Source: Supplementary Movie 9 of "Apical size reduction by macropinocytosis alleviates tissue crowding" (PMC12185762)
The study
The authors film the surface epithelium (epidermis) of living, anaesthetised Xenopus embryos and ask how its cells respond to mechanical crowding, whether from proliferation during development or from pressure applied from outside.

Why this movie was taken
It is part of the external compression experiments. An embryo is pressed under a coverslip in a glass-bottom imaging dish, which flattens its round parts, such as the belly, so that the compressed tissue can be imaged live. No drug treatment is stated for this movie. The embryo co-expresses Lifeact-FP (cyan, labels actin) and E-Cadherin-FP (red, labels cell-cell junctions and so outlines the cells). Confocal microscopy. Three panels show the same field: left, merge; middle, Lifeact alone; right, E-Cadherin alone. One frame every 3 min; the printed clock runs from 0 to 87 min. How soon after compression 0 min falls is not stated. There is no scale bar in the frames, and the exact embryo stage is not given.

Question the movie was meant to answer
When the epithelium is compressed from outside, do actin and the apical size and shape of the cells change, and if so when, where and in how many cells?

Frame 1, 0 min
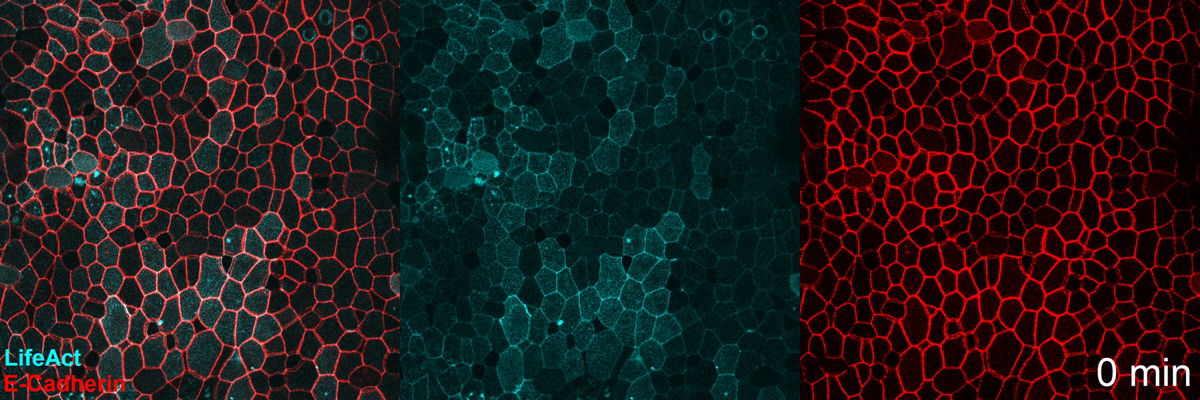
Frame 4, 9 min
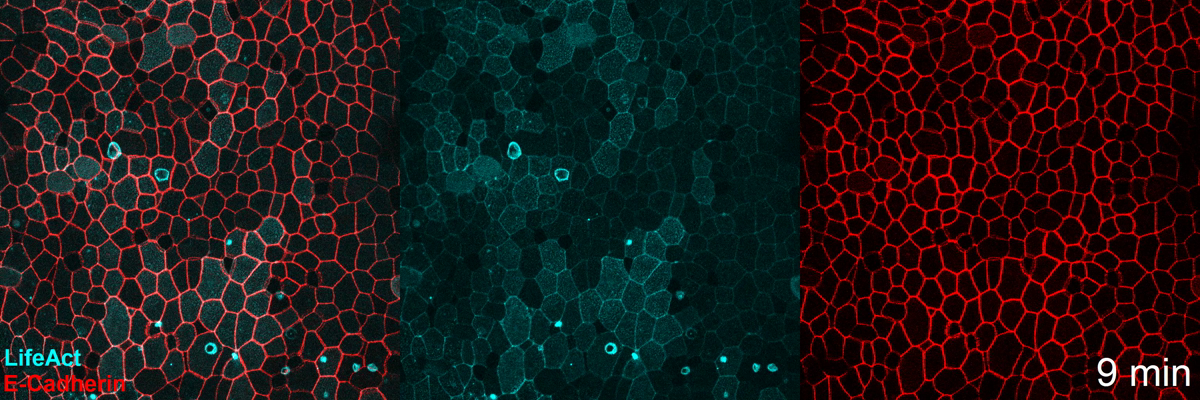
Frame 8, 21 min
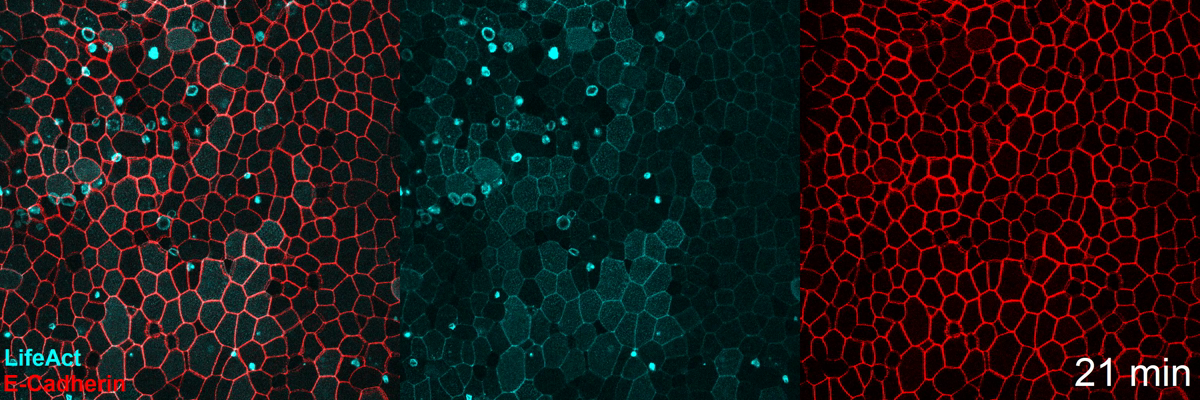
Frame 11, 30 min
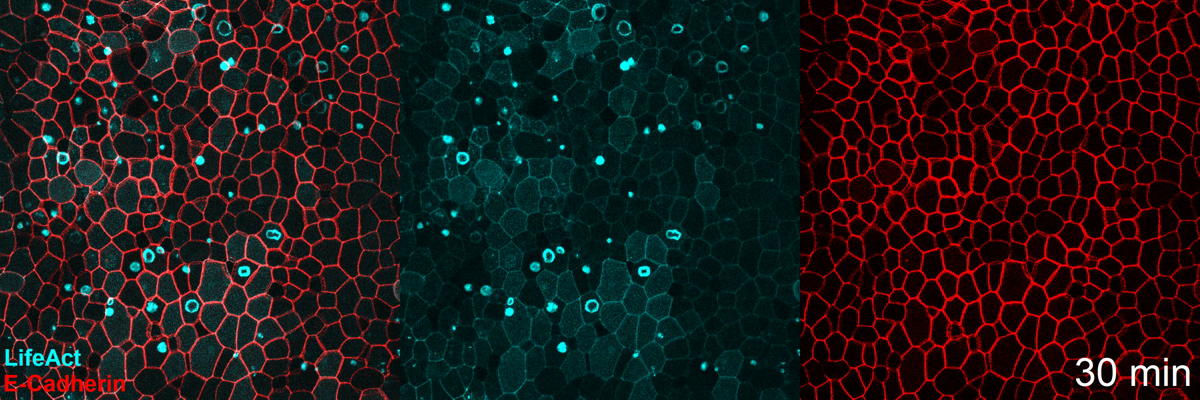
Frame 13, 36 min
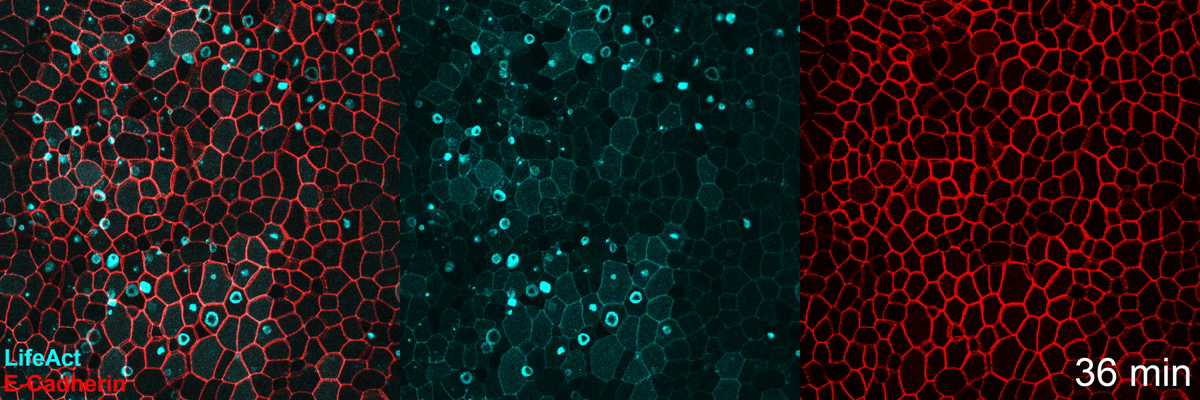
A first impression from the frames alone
Compressed epidermal cells make transient actin rings inside single apices, and these pair with apical shrinkage, as if cells internalise apical membrane. Seen: Lifeact patches grow into rings smaller than the cell, fill to a focus and fade, while E-cadherin outlines stay closed. From the earlier tracking notes: cells that make rings lose apical area and ringless cells gain it, while the sheet total holds. Known: large actin-rimmed cups close this way in macropinocytosis. Inference: an epithelial cell under load may shed apical area by swallowing membrane instead of being extruded or contracting its whole belt. The background explains neither the rings nor the area exchange.

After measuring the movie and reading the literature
Squeezed skin cells swallow part of their surface
When frog embryo skin is pressed, most tracked cells briefly form a ring of actin on their outer face and that face then shrinks by roughly a tenth, which is the membrane-swallowing result the source paper already reports.

The first reader saw something real and read it correctly, but it is the headline of the source paper.

What this movie cannot test comes first. It has no dextran, membrane marker or inhibitor, so membrane uptake is not shown here; that rests on the authors' data. The 3-min sampling cannot order ring and first shrinkage within one frame.

In the pressed epidermis, Lifeact patches open into rings on single apices, fill in and vanish. The bright fraction rises from 0.6% at 6 min to 3.3% at 45 min and falls to 0.7% by 87 min. Of 259 tracked interior cells, 186 (72%) had at least one event. A hole was resolved in 65 of 275 events, and about 21 of 24 sampled events looked like rings by eye, so 186 is slightly generous.

Rings and area are linked in time. Area is flat for 15 min before onset, then drops to 0.92 within 6 min while ringless cells widen. Own area was lower afterwards in 210 of 233 events, and in 62 of 63 with a resolved hole. The excess loss over concurrent ringless cells is 13%, outside a cell-identity shuffle.

Whole-movie outcomes are looser: 116 of 186 ring cells ended smaller and 51 of 73 ringless cells ended larger. The left half contracts and the right expands, so right-hand ring cells end at 1.00, below their neighbours but not below their start. Twenty-seven interior tracks were lost and not inspected.

Compressed Movie 10 shows the same pairing more weakly, only just beyond its shuffle range and with few ringless cells. Uncompressed Movie 3 had no bright blob in 10 of 16 sampled frames. In Movie 7 dextran appears inside cells after rings.

The paper supplies the missing tests. Dextran and membrane enter through rings, also dextran under compression, where area falls to about 0.87 from event onset (Supplementary Fig. 3f,g). Junction proteins stay out. Amiloride suppresses the wave and the remodelling. The text says hosts shrink and neighbours stretch, citing this movie. Hydra is the nearest outside case: stretch-sensitive macropinocytic rings in an epithelium.

What is left is detail: 72 cells with two or more events, and single-ring cells recovering from 0.89 to 0.955. Stretching by neighbours explains this equally well, and the authors already call the response reversible. Myosin pull at the ring may add to the shrinkage. I class the finding as confirmed, supported and already in the source paper.

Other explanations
1. Local actomyosin pull around the ring causes part of the shrinkage, about 15% as a major contributor (overlaps with the best explanation). For: myosin II rims ruffles and blebbistatin abolishes them (Fig. 1j-l); partial rebound. Against: dextran and membrane do enter. Not separable in this movie.
2. Cells already shrinking or crowded make rings as a marker, about 3%. Against: area flat for 15 min before onset.
3. Drift, bleaching or segmentation error explains the pairing, under 2%. Against: shuffle null and concurrent controls, threshold stability. A left-right tissue shift does alter absolute final areas.
4. Rings are early extrusion or apoptosis, under 1% for most events. Against: rings cover about 13% of the apex and 259 outlines persist; marked extrusions in Movie 10 look different. The 27 interior lost tracks were not inspected.

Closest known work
PMC12185762 (opened; source): same movie, rings, timed area loss, neighbour stretch and interpretation. Left as new: only the counts of repeat rings per cell and the 30-min partial re-expansion, not seen in the passages and figures I looked at.
PMC10916863 (opened, passages read; nearest outside paper): Hydra outer epithelium, LifeAct rings take up dextran, stretch and Piezo1 activators suppress them; the authors suggest roles in membrane tension and tissue remodelling. Differs: stretch rather than compression, no per-cell apical loss paired with rings in the passages read.
PMC12005724 (opened, passages read): simulation in which endocytosis lowers the apical reference size; no rings.
PMC9012786 (not opened): Yoda1 inhibits macropinocytosis in A431 cells.
PMC3753550 (not opened): tubular endocytosis remodels the Drosophila apex.

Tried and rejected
Fixed-brightness detection was replaced by a per-cell threshold; result held. Conserved total area was set aside: a confluent sheet in a fixed field nearly conserves it. Blob counts in a check were not used as ring counts (105 blobs in frame 1 are junctions and puncta). Requiring a resolved hole keeps only 65 of 275 events, too strict at 3-min sampling, but gives the same drop. Long event durations (90th percentile 43.8 min) are merged events or puncta, not ring lifetimes. Rebound as a new finding: confounded. Mosaic expression as cause of ringless cells: similar starting Lifeact. Cannot be run here: dextran, membrane marker, inhibitors, sub-3-min ordering. First script failed on an import; a supplement page 4 request failed, the needed pages 1 and 3 were then shown.

